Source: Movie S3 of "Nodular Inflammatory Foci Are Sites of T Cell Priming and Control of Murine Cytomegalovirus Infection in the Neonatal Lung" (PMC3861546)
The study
The authors infect newborn C57BL/6 mice through the airway with reporter murine cytomegalovirus (MCMV) and study infected cells and immune cells in the lung.

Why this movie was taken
It compares transferred T cells near infected cells when the virus does or does not carry the antigen they recognise. Left: MCMV-2D, no SIINFEKL peptide. Right: MCMV-3D, which encodes SIINFEKL. Naïve CD8+ OTI T cells (SIINFEKL-specific, from OTIxGFP mice) were injected intraperitoneally 4–5 days after infection; lungs were explanted 2 days later and 400 µm slices imaged live by 2-photon microscopy at 37°C. Red: mCherry, infected cells; green: GFP, OTI T cells; blue: second harmonic generation, a label-free tissue signal. Fields are foci of infected cells. Z-stacks were taken every 20–30 s. Scale bar 20 µm. The printed clock reads 0 in the first frame and 19 min 30 s in the last. The playback label changes from 5fps to 10fps and the fields differ, so the file probably holds several scenes; whether the clock restarts is unsure.

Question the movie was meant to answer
How do the number, appearance and movement of OTI T cells near infected cells compare between the two viruses 2 days after transfer?

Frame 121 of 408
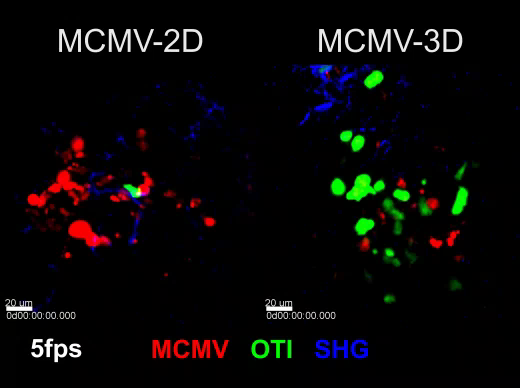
This is a slice of living newborn mouse lung holding foci of MCMV-infected cells, which make mCherry from the viral genome, among collagen that gives the second harmonic signal. OTI cells carry one T-cell receptor, specific for SIINFEKL on MHC class I. Naïve CD8+ T cells usually meet antigen on dendritic cells in lymph nodes, then enlarge, divide and enter inflamed tissue; in the neonatal MCMV-infected lung, antigen-presenting cells inside the inflammatory foci can also prime them (PMC13128127). MCMV interferes with MHC class I display. Both viruses infect and inflame the lung, but only MCMV-3D supplies the peptide, so the comparison separates antigen recognition from general recruitment by inflammation.

Two days after transfer, the MCMV-2D focus has many infected cells, some swollen and rounded, yet just one obvious OTI cell, overlapping an infected cell. The MCMV-3D focus holds well over a dozen OTI cells, several 10–15 µm across and one elongated to about 20 µm. That is large for naïve T cells, so they are probably activated blasts, though bright display may exaggerate their size. Some lie against infected cells. Infected cells here are fewer and smaller, which could reflect killing or simply a different focus. Motility, stable contact and killing cannot be judged from one time point.

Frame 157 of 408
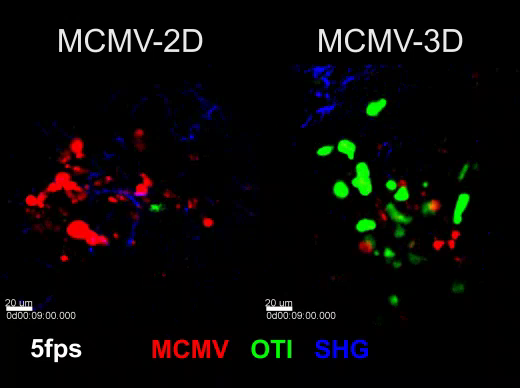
OTI cells in the MCMV-3D focus mostly stay put while continually changing shape, as T cells held by local antigen or adhesion would. Over nine minutes the rounded cell beside the central cluster barely shifts, the clustered cells rearrange against one another, and the elongated cell briefly extends a protrusion, then withdraws it. They can still migrate: one cell travels about 20 µm from the collagen toward the cluster (roughly 2 µm/min), and two touching cells separate. Two infected cells gain OTI overlap from about 6 min, lastingly on one and for only a few minutes on the other, which suggests closer contact, although cells at different depths could also overlap. Both keep their mCherry, so no killing is visible.

The lone MCMV-2D cell slides along its infected neighbour and is free of it by 2 min, some 25 µm away and dimmer, perhaps because it moved in depth. It then nearly stalls, shifting only a few micrometres in the next seven minutes. The contact began before the recording, so its full length is unknown, and one cell is weak evidence about recognition. Its stall shows that slowing need not mean antigen recognition: tissue crowding or movement in depth could also explain it.

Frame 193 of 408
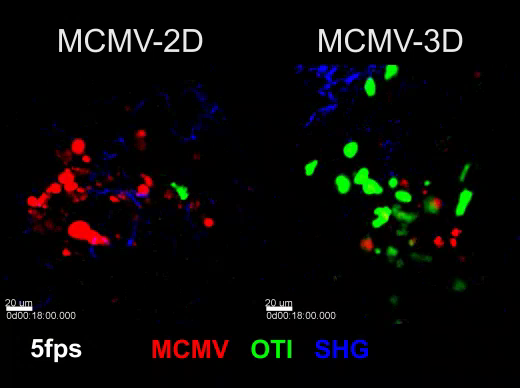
OTI cells in the MCMV-3D focus remain gathered around infected cells, but some keep migrating, so retention is local and partial. One cell moves about 10–15 µm onto mCherry-positive material over roughly five minutes, then becomes lobed as the signals overlap, probably spreading on an infected cell or its debris. Another OTI cell stays against a rounded infected cell for all nine minutes, as expected of a lasting, antigen-supported contact. That target keeps its mCherry, so killing is still not shown. Near the collagen, one cell crawls out of the focus at about 3 µm/min. A second appears beside it, probably from another depth, though division cannot be excluded.

The lone MCMV-2D cell had not left for good. After stalling until about 11.5 min it hops roughly 12 µm back to its infected neighbour in 30 s, overlaps it for about four minutes, then stretches and moves off at roughly 15 µm/min, regaining its GFP brightness. This probing and release fits adhesion or chemokine-guided scanning without recognition, so proximity alone does not prove antigen recognition.

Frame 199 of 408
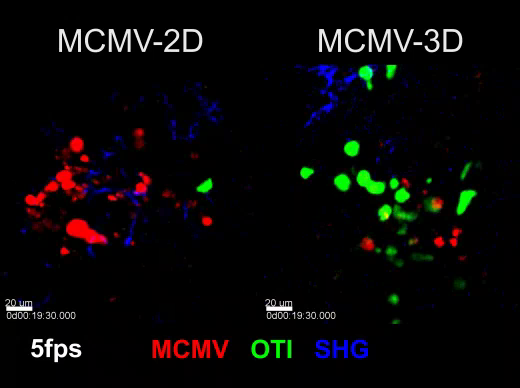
OTI cells differ most in how far they travel. The lone MCMV-2D cell stretches to about 20 µm and advances with a narrow rear, then halts and shortens as its front draws back, an amoeboid crawl that carries it about 19 µm in 90 s (roughly 12 µm/min). It passes mCherry-positive fragments without stopping, consistent with no antigen stop signal.

Most OTI cells in the MCMV-3D focus hold position and several round up. The lobed cell on mCherry-positive material draws in its lobes yet keeps the overlap, so the contact outlasts the spreading. The material lay there before the T cell reached it, so the cell more likely covers it than brought it, although it could be debris. The infected cells nearby keep their mCherry, so this sequence shows retention but no killing.

Arrest is not universal: an OTI cell at the collagen moves about 10 µm outward, trailing a thin tail, probably its uropod. These cells can therefore still migrate, so local antigen or adhesion more likely holds the others than general immobility.

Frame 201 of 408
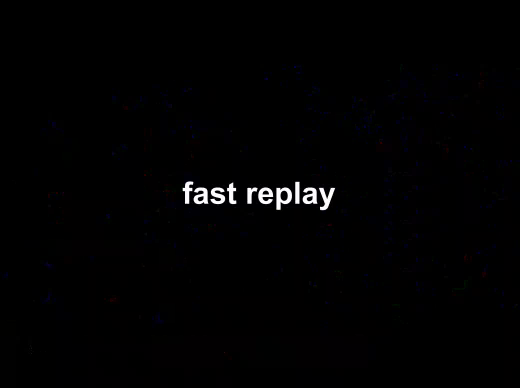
The lung shows no new cell behaviour here. The recording has reached 19 min 30 s and gives way to a "fast replay" card, so the vanished OTI and infected cells have not died, moved away or lost their reporters.

The card implies that the coming scenes repeat earlier recordings at a higher playback rate. Crawling will look quicker with no change in the cells' physiology, so speeds must come from the printed clock. A replay may make the contrast between the wandering MCMV-2D cell and the retained MCMV-3D cluster easier to see, but it adds no independent cells or foci.

The evidence therefore stands where it was: in the fields followed so far, many OTI cells hold position near infected cells where SIINFEKL is encoded and a single cell roams where it is not. Antigen-dependent accumulation and retention probably explain this, while killing remains undemonstrated.

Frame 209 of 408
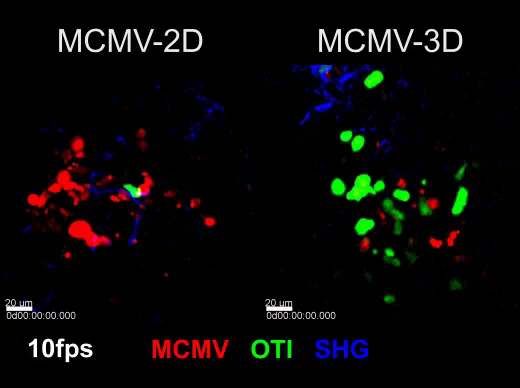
The OTI cells have not reset their positions. The clock is back at 0 and the same two foci return, so this is the first recording again. The lone MCMV-2D cell overlapping its infected neighbour is therefore its original contact, not a third visit, and the paired and elongated cells in the MCMV-3D focus are back where they started.

The starting arrangement does qualify the antigen explanation. Several of the brightest MCMV-3D OTI cells, including the central cluster and the pair toward the collagen, press against or lie beside one another rather than obvious mCherry-positive cells. If antigen holds them, some could be reading SIINFEKL on unlabelled phagocytes that took up infected material, or on infected cells too dim to see. T cell–T cell adhesion through LFA-1 and ICAM-1, known from activated T cells elsewhere, or local chemokine could also gather them. None of these is labelled here.

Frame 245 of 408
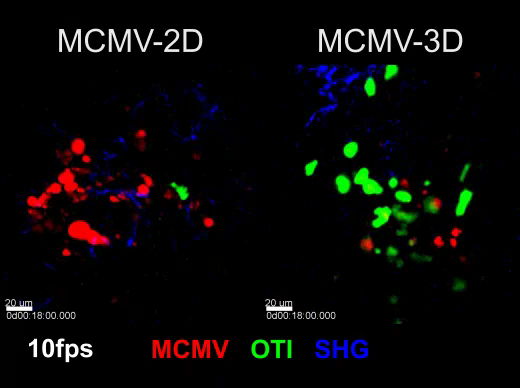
The replay returns to 18 min and adds no new cells, but following whole tracks refines the picture. Most MCMV-3D OTI cells stay within about 10 µm of where they began, while a minority alternate between holding and moving. The cell that moved from the collagen toward the cluster covers about 20 µm by 9 min, then turns back, so its approach did not end in capture.

The touching pair tests the T cell-adhesion idea. Its members stay together for roughly 6 min, then part, one ending more than 30 µm from its partner, so their contact was temporary. The central cells stay clustered and an OTI signal persists beside a rounded infected cell, so local antigen or longer-lived adhesion could still hold those cells.

The departing MCMV-3D cell's net displacement (about 35 µm) matches that of the lone MCMV-2D cell, so my earlier emphasis on distance was too strong: the MCMV-2D cell stands out for its faster bursts and reversals. The MCMV-3D infected cells in contact with OTI signal vary in mCherry by up to about a third, but none disappears, and untouched MCMV-2D infected cells vary more, so this is not evidence of killing.

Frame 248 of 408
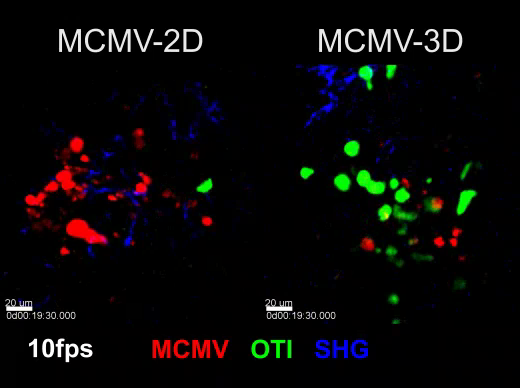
OTI migration comes in bursts. These are the same 90 s of recording described in the frame 199 note, but the steps can now be separated. The MCMV-2D cell advances about 10 µm in each of the first two 30 s intervals, then stops. The 12 µm/min average therefore hides a burst near 20 µm/min. At the halt the rear holds still and the front retreats about 4 µm, so the lead protrusion probably collapses as the cell pauses, although the cell could be tilting out of depth.

In the MCMV-3D focus, the cell at the collagen speeds up as its tail narrows, as expected when actin drives the front and myosin contracts the rear. A teardrop-shaped cell at the cluster's edge creeps about 5 µm away before drawing in its tail. The lobed cell becomes compact yet keeps its mCherry overlap, so shape change and detachment are separable. The replay adds no new evidence of killing.

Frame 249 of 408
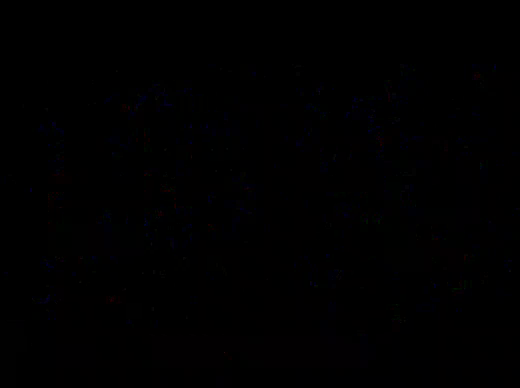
The lung shows no new behaviour here, because the replay has ended at 19 min 30 s and the picture has cut to black. The OTI cells, the infected cells and the collagen's second harmonic signal vanish together with the printed labels. Killing would remove mCherry cell by cell and leave the collagen in place, so this loss says nothing about the fate of the infected cells. The faint residue is compression, not surviving cells.

At the last readable time point, the MCMV-2D focus still held its infected cells and one OTI cell, while many OTI cells remained in the MCMV-3D focus, some overlapping mCherry. That still fits antigen-supported accumulation, but it rests on one focus per virus. If another scene follows, new foci would test whether the scarcity of OTI cells with MCMV-2D is general or particular to this field.

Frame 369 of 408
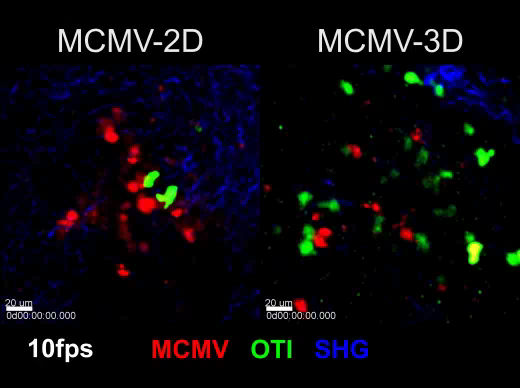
A second pair of foci repeats the contrast in OTI number: two obvious OTI cells plus a faint one with MCMV-2D, against roughly twenty with MCMV-3D. The movie labels it a second example and has already played its 19.5 min once; this frame is the replay restarting at 0. In that first pass the bright MCMV-2D cells stay among their infected neighbours while many MCMV-3D cells crawl. The scarcity with MCMV-2D is therefore less likely to be peculiar to one field. Priming and division, here or elsewhere, could raise the MCMV-3D numbers, as could local retention.

Proximity separates the viruses less well. Both bright MCMV-2D cells lie beside infected cells, and one sends lobes among them, while many MCMV-3D cells touch no obvious target. Inflammation or chemokine probably suffices to bring a few OTI cells in. These MCMV-2D cells are also about 12–18 µm long, so my use of size as a sign of activation in MCMV-3D was too strong.

In the MCMV-3D focus, OTI cells press against a bright infected pair, and one compact body carries both GFP and mCherry. It could be an OTI cell over an infected cell, or one carrying infected material. Infected cells again look smaller or fragmented there, which suggests killing but does not show it.

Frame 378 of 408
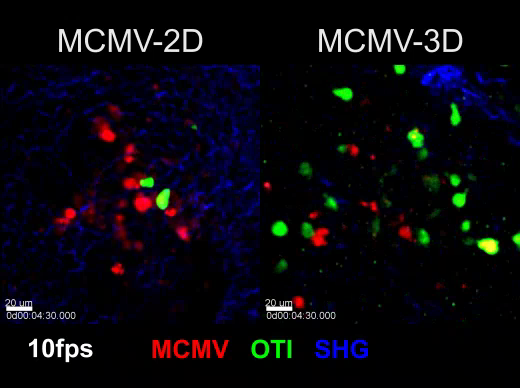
In this second pair of foci the motility contrast reverses. Both bright MCMV-2D OTI cells reshape yet stay beside infected neighbours for 4.5 min, so a cell can linger without SIINFEKL, probably through adhesion, chemokine or confinement. Many MCMV-3D cells crawl: one trailing a thin rear process covers nearly 40 µm (about 8 µm/min), and a bright cell leaves the infected pair while a dimmer one remains. My suggestion that MCMV-2D cells stand out for speed therefore does not generalise; OTI number still separates the viruses.

Another MCMV-3D cell emerges, probably from depth, crosses over 20 µm and slows on small mCherry-positive fragments, which then show as spots within its outline. It may be engaging or overlying infected remnants.

The GFP- and mCherry-positive body elongates beyond 20 µm, shifts, then compacts as a unit. That favours a motile cell carrying both signals over a T cell crossing a fixed target, though detector bleed-through could contribute. Killing remains unshown.

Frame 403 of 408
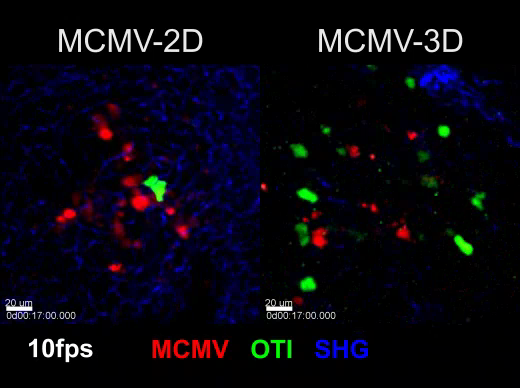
Contact persistence no longer separates the viruses in this pair of foci. Both bright MCMV-2D OTI cells stay among the same infected cells for 17 min, then press together with lobed outlines, so adhesion, chemokine or tissue confinement can probably hold them without SIINFEKL.

MCMV-3D OTI cells mix migration with arrest. The small mCherry-positive fragments stay behind once no T cell covers them, so that cell was probably passing over or probing them, not carrying them. A rounded cell about 20 µm away then holds still for some 10 min without an obvious infected partner, while a dim one stays against an infected cell.

Fewer OTI cells are visible in MCMV-3D now, roughly 13, still well above MCMV-2D. The infected cells persist, some dimmer by up to a third, so T cells crawling out of the imaged depth, with some bleaching or focal drift, explains the fall better than T-cell death. Killing remains unshown.

The mCherry in the GFP-bright crawling body fades, and another OTI cell, beside an infected cell that loses nothing, gains a whole-cell mCherry signal as its own GFP brightens (6–9 min). Both weaken my idea of stably carried infected material and favour bleed-through from bright GFP.

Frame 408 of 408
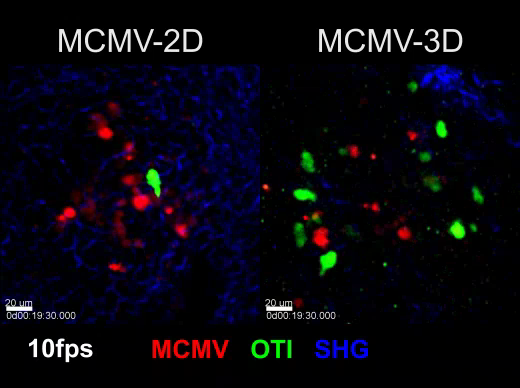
MCMV-3D OTI cells keep patrolling among infected cells to the last time point. One crawls about 20 µm in 2.5 min (roughly 9 µm/min) toward a bright infected cell, drawing a narrow tail behind it as a migrating T cell does with its uropod, but no clear contact forms before the recording ends. A dimmer OTI cell stays against that same infected cell. Near them, GFP signal appears by 18 min 30 s and then overlaps small mCherry-positive fragments, which fits a T cell arriving from depth to probe or cross them.

The rounded cell that had been holding still now elongates in place, so its arrest was not inertness.

The two MCMV-2D OTI cells now share one elongated outline, so they probably overlap, or one has left the imaged depth.

Across both pairs of foci, OTI number is the consistent difference, fitting antigen-driven expansion or retention. Movement varies within each virus, and the infected cells in contact keep their mCherry, so killing is not shown.

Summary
Naïve OTI T cells that meet SIINFEKL on MHC class I are known to become activated and divide, and in neonatal MCMV infection antigen-presenting cells within lung foci can prime CD8 T cells (PMC13128127). Priming is not visible here; the movie shows the lung two days after transfer.

In the first pair of foci, one OTI cell is obvious with MCMV-2D and well over a dozen with MCMV-3D. Over 19.5 min the MCMV-2D cell leaves its infected neighbour within 2 min, returns at 12 min for about 4 min, then departs, with bursts near 20 µm/min. Most MCMV-3D cells hold position while changing shape, but a touching pair separates after about 6 min and some cells crawl. The fast replay adds no new cells.

In the second pair, two bright MCMV-2D cells linger among infected cells throughout, while many MCMV-3D cells crawl, some at 8–9 µm/min. About 20 MCMV-3D cells are visible at 0 min and fewer at the end, probably because some left the imaged depth. Contacted infected cells generally keep their mCherry; modest dimming also affects untouched cells.

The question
The movie answers partly. For number, the answer is consistent: OTI cells are far more numerous with MCMV-3D in both pairs of foci (frames 121 and 369) and remain so at the end (199 and 408). The study's movie at one day shows the same contrast in two further pairs. This fits antigen-driven priming, expansion or retention, which the movie cannot separate.

Appearance shows no reliable difference: large, rounded, lobed and elongated OTI cells occur with MCMV-3D, and the few MCMV-2D cells are also large and change shape.

Movement differs between foci: the MCMV-2D cell roams in the first pair (121–199, replayed 209–248), but the bright MCMV-2D cells linger in the second (281–360, replayed 369–408). With one to three MCMV-2D cells per focus, no general motility difference is established. Killing is not shown.

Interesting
1. OTI cells without their antigen can stay beside infected cells for at least 17 min (369–403). Adhesion, chemokine or confinement could hold them. I am confident they linger, not why. Test: track many OTI cells while blocking LFA-1 or CXCR3, with polyclonal T cells as a control.

2. MCMV-3D OTI cells cluster with one another, often without an obvious infected partner (121, 199). Unlabelled antigen-presenting cells might hold them: in the study's one-day CD11c-YFP movie, OTI cells touch CD11c-positive cells beside infected ones. Direct T cell adhesion is also possible, since LFA-1–ICAM-1 clusters activated T cells in tumours (PMC6143661). Clustering is clear, its cause speculative. Test: image CD11c reporter mice at two days, block SIINFEKL–MHC class I in slices, and use a calcium reporter in OTI cells to detect recognition.

3. MCMV-3D infected cells look smaller or more fragmented in both pairs (121, 369). Earlier killing is possible, but my confidence is low: at one day, one MCMV-3D focus holds more mCherry than its MCMV-2D partner, so foci vary, and naïve T cells transferred into MCMV-infected neonates become CD8 effectors with low cytotoxicity (PMC13128127). Test: measure foci with and without OTI transfer, use perforin-deficient OTI cells, and image a caspase reporter for longer.

